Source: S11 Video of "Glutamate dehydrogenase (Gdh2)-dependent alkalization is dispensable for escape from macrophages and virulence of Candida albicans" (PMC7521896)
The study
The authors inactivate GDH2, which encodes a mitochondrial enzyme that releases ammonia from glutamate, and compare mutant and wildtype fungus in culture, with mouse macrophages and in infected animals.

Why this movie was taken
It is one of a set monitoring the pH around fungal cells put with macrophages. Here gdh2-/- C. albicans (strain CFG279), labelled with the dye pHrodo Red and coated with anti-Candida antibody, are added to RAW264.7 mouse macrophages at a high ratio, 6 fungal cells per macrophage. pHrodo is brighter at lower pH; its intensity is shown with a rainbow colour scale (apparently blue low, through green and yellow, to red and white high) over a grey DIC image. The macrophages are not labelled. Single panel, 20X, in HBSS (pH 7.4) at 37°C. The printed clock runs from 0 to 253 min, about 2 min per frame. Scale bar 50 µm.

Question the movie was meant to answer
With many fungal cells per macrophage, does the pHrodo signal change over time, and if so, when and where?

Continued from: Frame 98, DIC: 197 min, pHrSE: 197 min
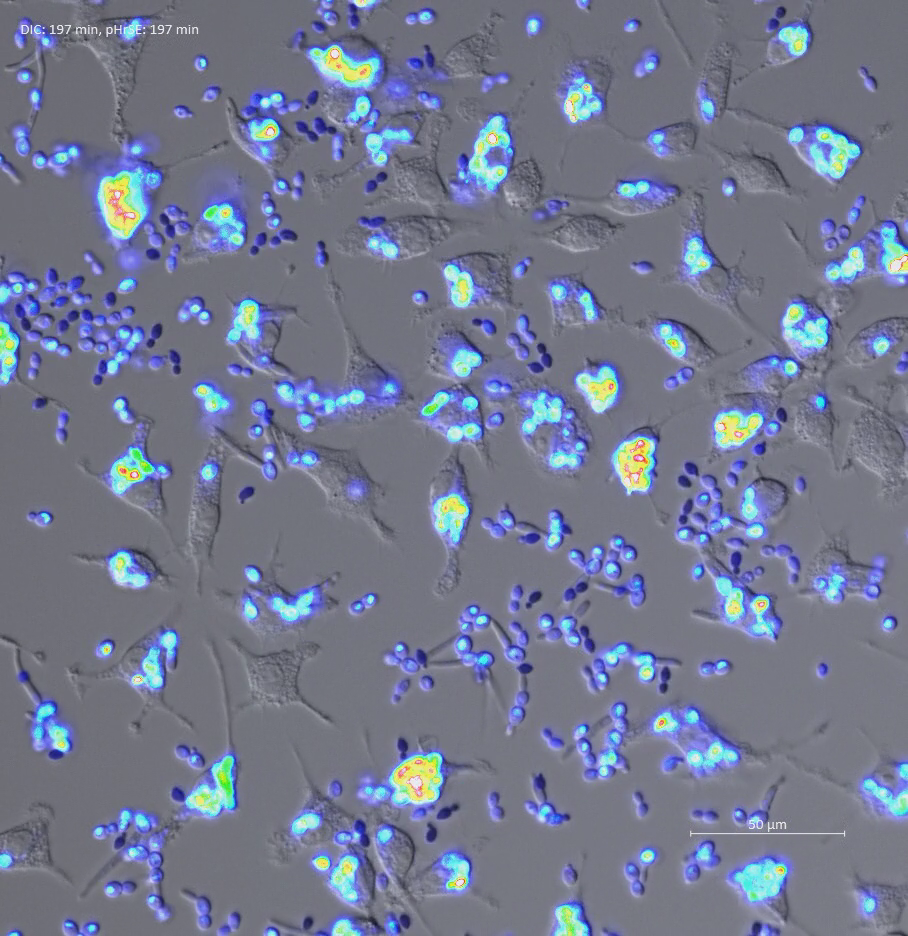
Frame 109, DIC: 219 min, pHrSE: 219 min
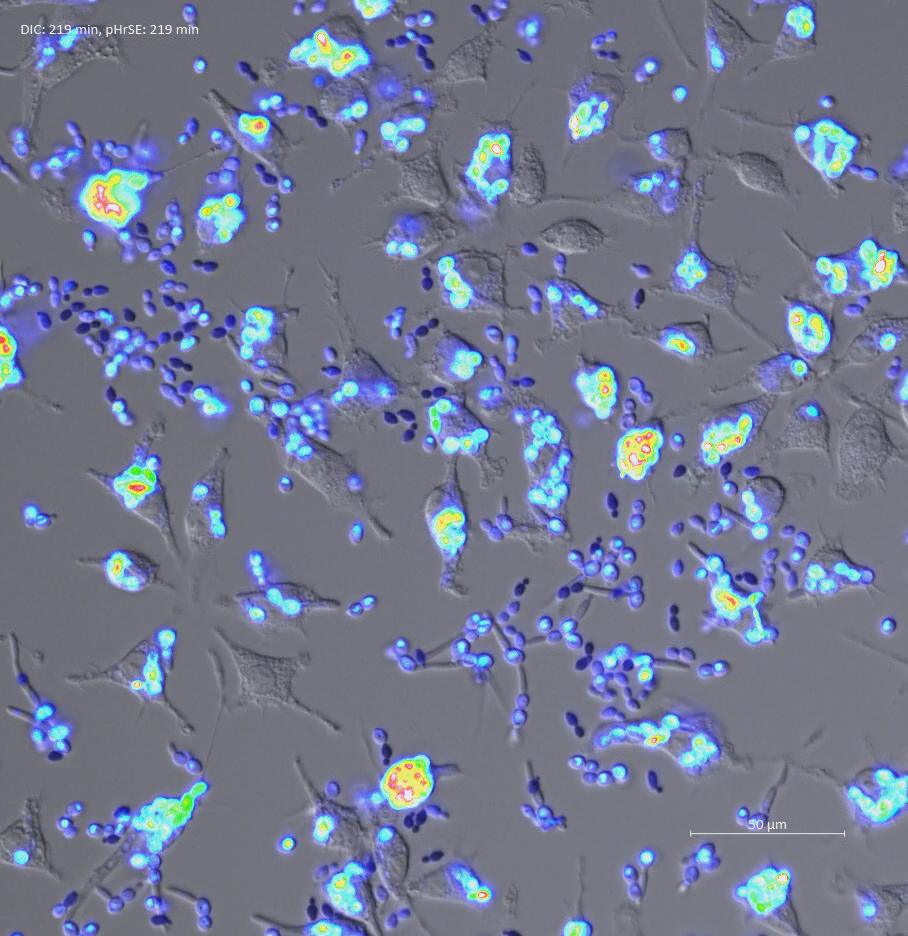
The macrophages still gather prey, now including filamenting fungi. The broad macrophage left of centre wins the yeast chain: from about 205 to 219 min most of the line leaves the slender cell above and bunches at the broad cell's leading end, so the slender cell had not swallowed it. The yeast there stay modest and hazy, as expected if they are attached or only newly engulfed. The macrophage below the free fungal clusters reaches sideways by about 215 min and now carries a file of yeast along that arm.

At lower left, the slender loaded macrophage spreads between about 199 and 209 min onto a cluster whose germ tubes grew while free. It covers yeast at their bases, but a long filament still extends well beyond it, so engulfment is incomplete; its older cargo stays bright.

A rounded right-hand macrophage with dispersed cargo at 197 min repacks it and brightens again. This favours stacking over lasting neutralisation, though renewed acidification could contribute. Its neighbour lengthens and dims as its yeast separate. The large central macrophage also elongates, yet its resolved yeast keep similar signal, fitting stable phagosome pH.

Free yeast remain dim, and no hypha visibly bursts a loaded macrophage.

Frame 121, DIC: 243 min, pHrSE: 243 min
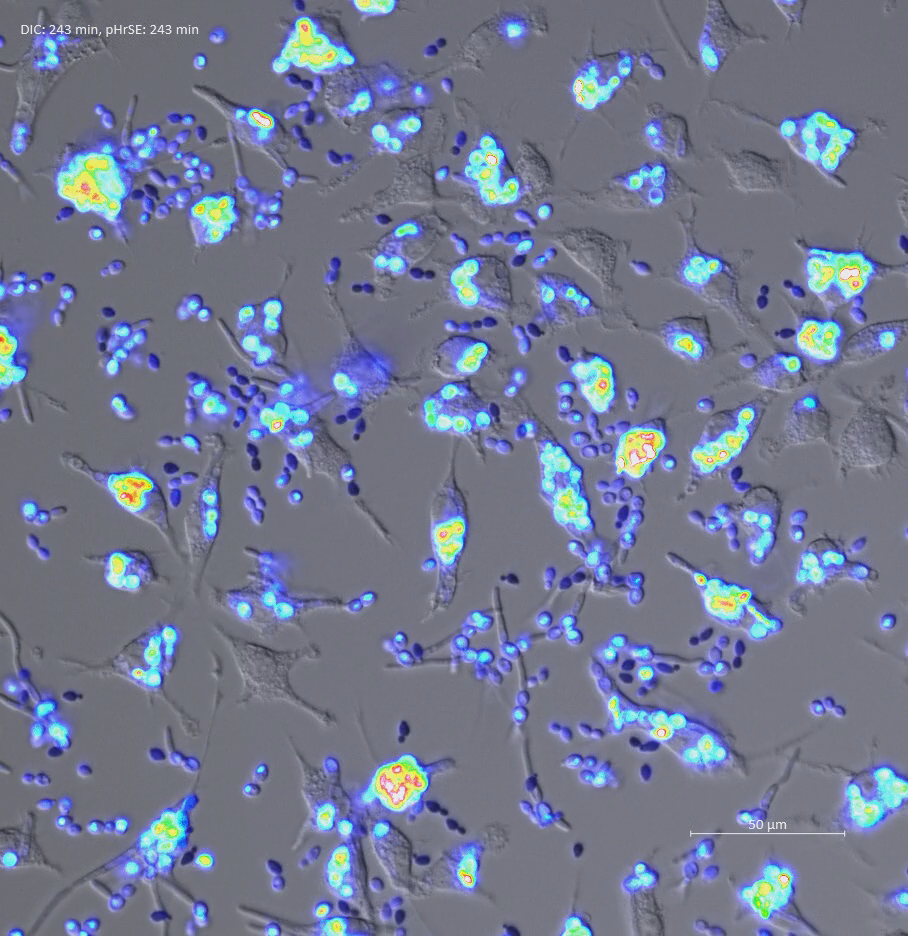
One macrophage now shows a clear local loss of acid signal. In the lower-left loaded cell, an edge chain of elongated fungi is bright until about 231 min, fades from 233 to 235 min and is nearly as dim as free fungi by 237 to 239 min, while other yeast in the same cell stay bright. At 243 min it has only begun to recover. The outlines stay sharp, so focus is not the cause. A leak in that phagosome membrane is the likeliest explanation: transient proton leaks occur in C. albicans phagosomes stretched by hyphae, often followed by repair (PMC6134096). Here filaments adjoin the cell, but stretching of this phagosome is not seen.

Recently caught yeast brighten elsewhere. The broad macrophage left of centre held its captured chain as a hazy group at 219 min; by about 237 to 243 min several yeast there are distinct and bright, one intensely so, probably through engulfment and lysosome fusion, though they also come into focus and bunch.

Most older loads shift without fading. On the right, two groups merge into a compact bright mass, and the large central macrophage narrows into a spindle. The dim far-left yeast patch largely disperses. Free filaments lengthen, and none visibly bursts a host.

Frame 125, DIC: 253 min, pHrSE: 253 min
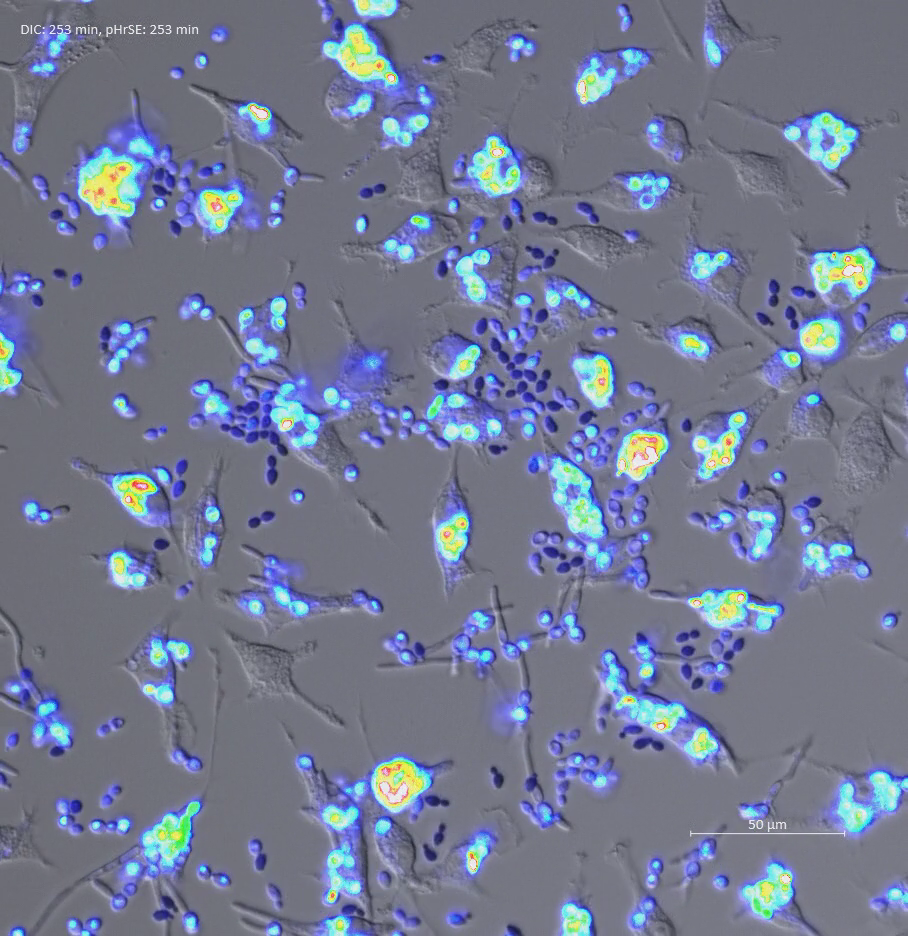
The macrophages end the movie with most of their cargo acidic at 253 min, and the one local loss of signal reverses. In the lower-left loaded cell, the dimmed edge chain is partly bright by 245 min and fully bright by 247 to 249 min, so its fungi had kept their dye. A membrane repaired and re-acidified, perhaps by new lysosome fusion, fits this well, though no membrane marker shows it.

Phagosomes keep moving: the top loaded macrophage stretches and carries its intense yeast along, and a crescent in the upper central cell closes toward a ring.

A raft of yeast gathers among the central macrophages from about 247 min yet stays very dim, so proximity to a macrophage does not raise pHrodo. The macrophage that had been below the crowd still has a dark tube projecting from one end, with an intense yeast at its base, so a partly engulfed filament can coexist with acid around the body.

Over four hours, then, signal rises after capture, at different times in different cells, and mostly persists, with one clear transient loss and no visible rupture of a loaded macrophage. Stacking prevents reading exact pH, and without wildtype fungi in this field, Gdh2's contribution cannot be judged.

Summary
RAW264.7 macrophages capture antibody-coated *C. albicans*, probably through Fc receptors, and enclose the yeast in phagosomes that V-ATPase should acidify, brightening pHrodo. At 0 min the yeast lie mostly free and dim. They settle three- to fourfold by 35 min, with strong signal still rare. Loaded macrophages brighten by 65 min, and several hold compact bright groups by 93 min. Individual fungi are caught brightening: a pair between 81 and 93 min, and three dim fungi in turn between 123 and 131 min soon after capture. Crowding adds to the signal in packed cells. Germ tubes start on free fungi near 101 min and are distinct by 117 min, dark in pHrodo, probably because their wall was made after labelling. One germ-tube-bearing fungus is swallowed by about 139 min and its body brightens by about 159 min; from about 165 min other macrophages partly engulf filamenting fungi. Late uptake continues, with a chain gathered between 205 and 219 min brightening by 243 min. In one macrophage a chain of fungi loses its signal at 233 to 239 min and regains it by 249 min. At 253 min most cargo is bright, and no host is visibly burst.

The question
Yes. pHrodo signal rises mainly in yeast inside or held by macrophages, in some by 65 min and in more through 93 and 159 min, then mostly persists to 253 min. Most free yeast stay dim throughout. The rise is staggered because uptake is staggered. Dimming mostly accompanies loosening of packed yeast, with one exception: a brief, local, reversible loss near 237 min, probably a leaking phagosome. The amount of acidification is answered only partly, because of stacking, focus, uneven labelling and no inside-outside marker. This field has no wildtype fungi; a companion wildtype movie at the same ratio also brightens after capture and stays bright, so sustained signal is not peculiar to the mutant, but single fields with possibly different display scaling cannot measure a small effect of Gdh2.

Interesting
1. A chain of fungi in one loaded macrophage goes dark and recovers within about 15 min while its neighbours stay bright. Phagosomes holding growing hyphae leak protons transiently and reseal (PMC6134096). I am sure of the event, moderately sure of a leak. A leakage dye with a lysosome marker would test it.

2. Macrophages take in fungi that have already filamented, wholly in one case and partly in others, and the yeast bodies still brighten. The tubes seen to project grew before capture, so they show incomplete engulfment rather than escape; incompletely sealed phagosomes around hyphae are known (PMC5897098). New tubes starting inside loaded cells are hard to see under bright cargo. An outside-only wall stain and an actin marker would test it.

3. Feeding is very uneven: at 253 min packed macrophages lie near almost empty ones. Receptor level, activation or chance contact could explain this. Tracking uptake per cell with Fc receptor staining would test it.

4. Phagosomes form crescents and rings, as in a right-hand macrophage at 159 min, probably around the nucleus. Microtubule transport limited by nuclear bulk could do this. Nuclear and lysosome dyes, with nocodazole or dynein inhibition, would test it.

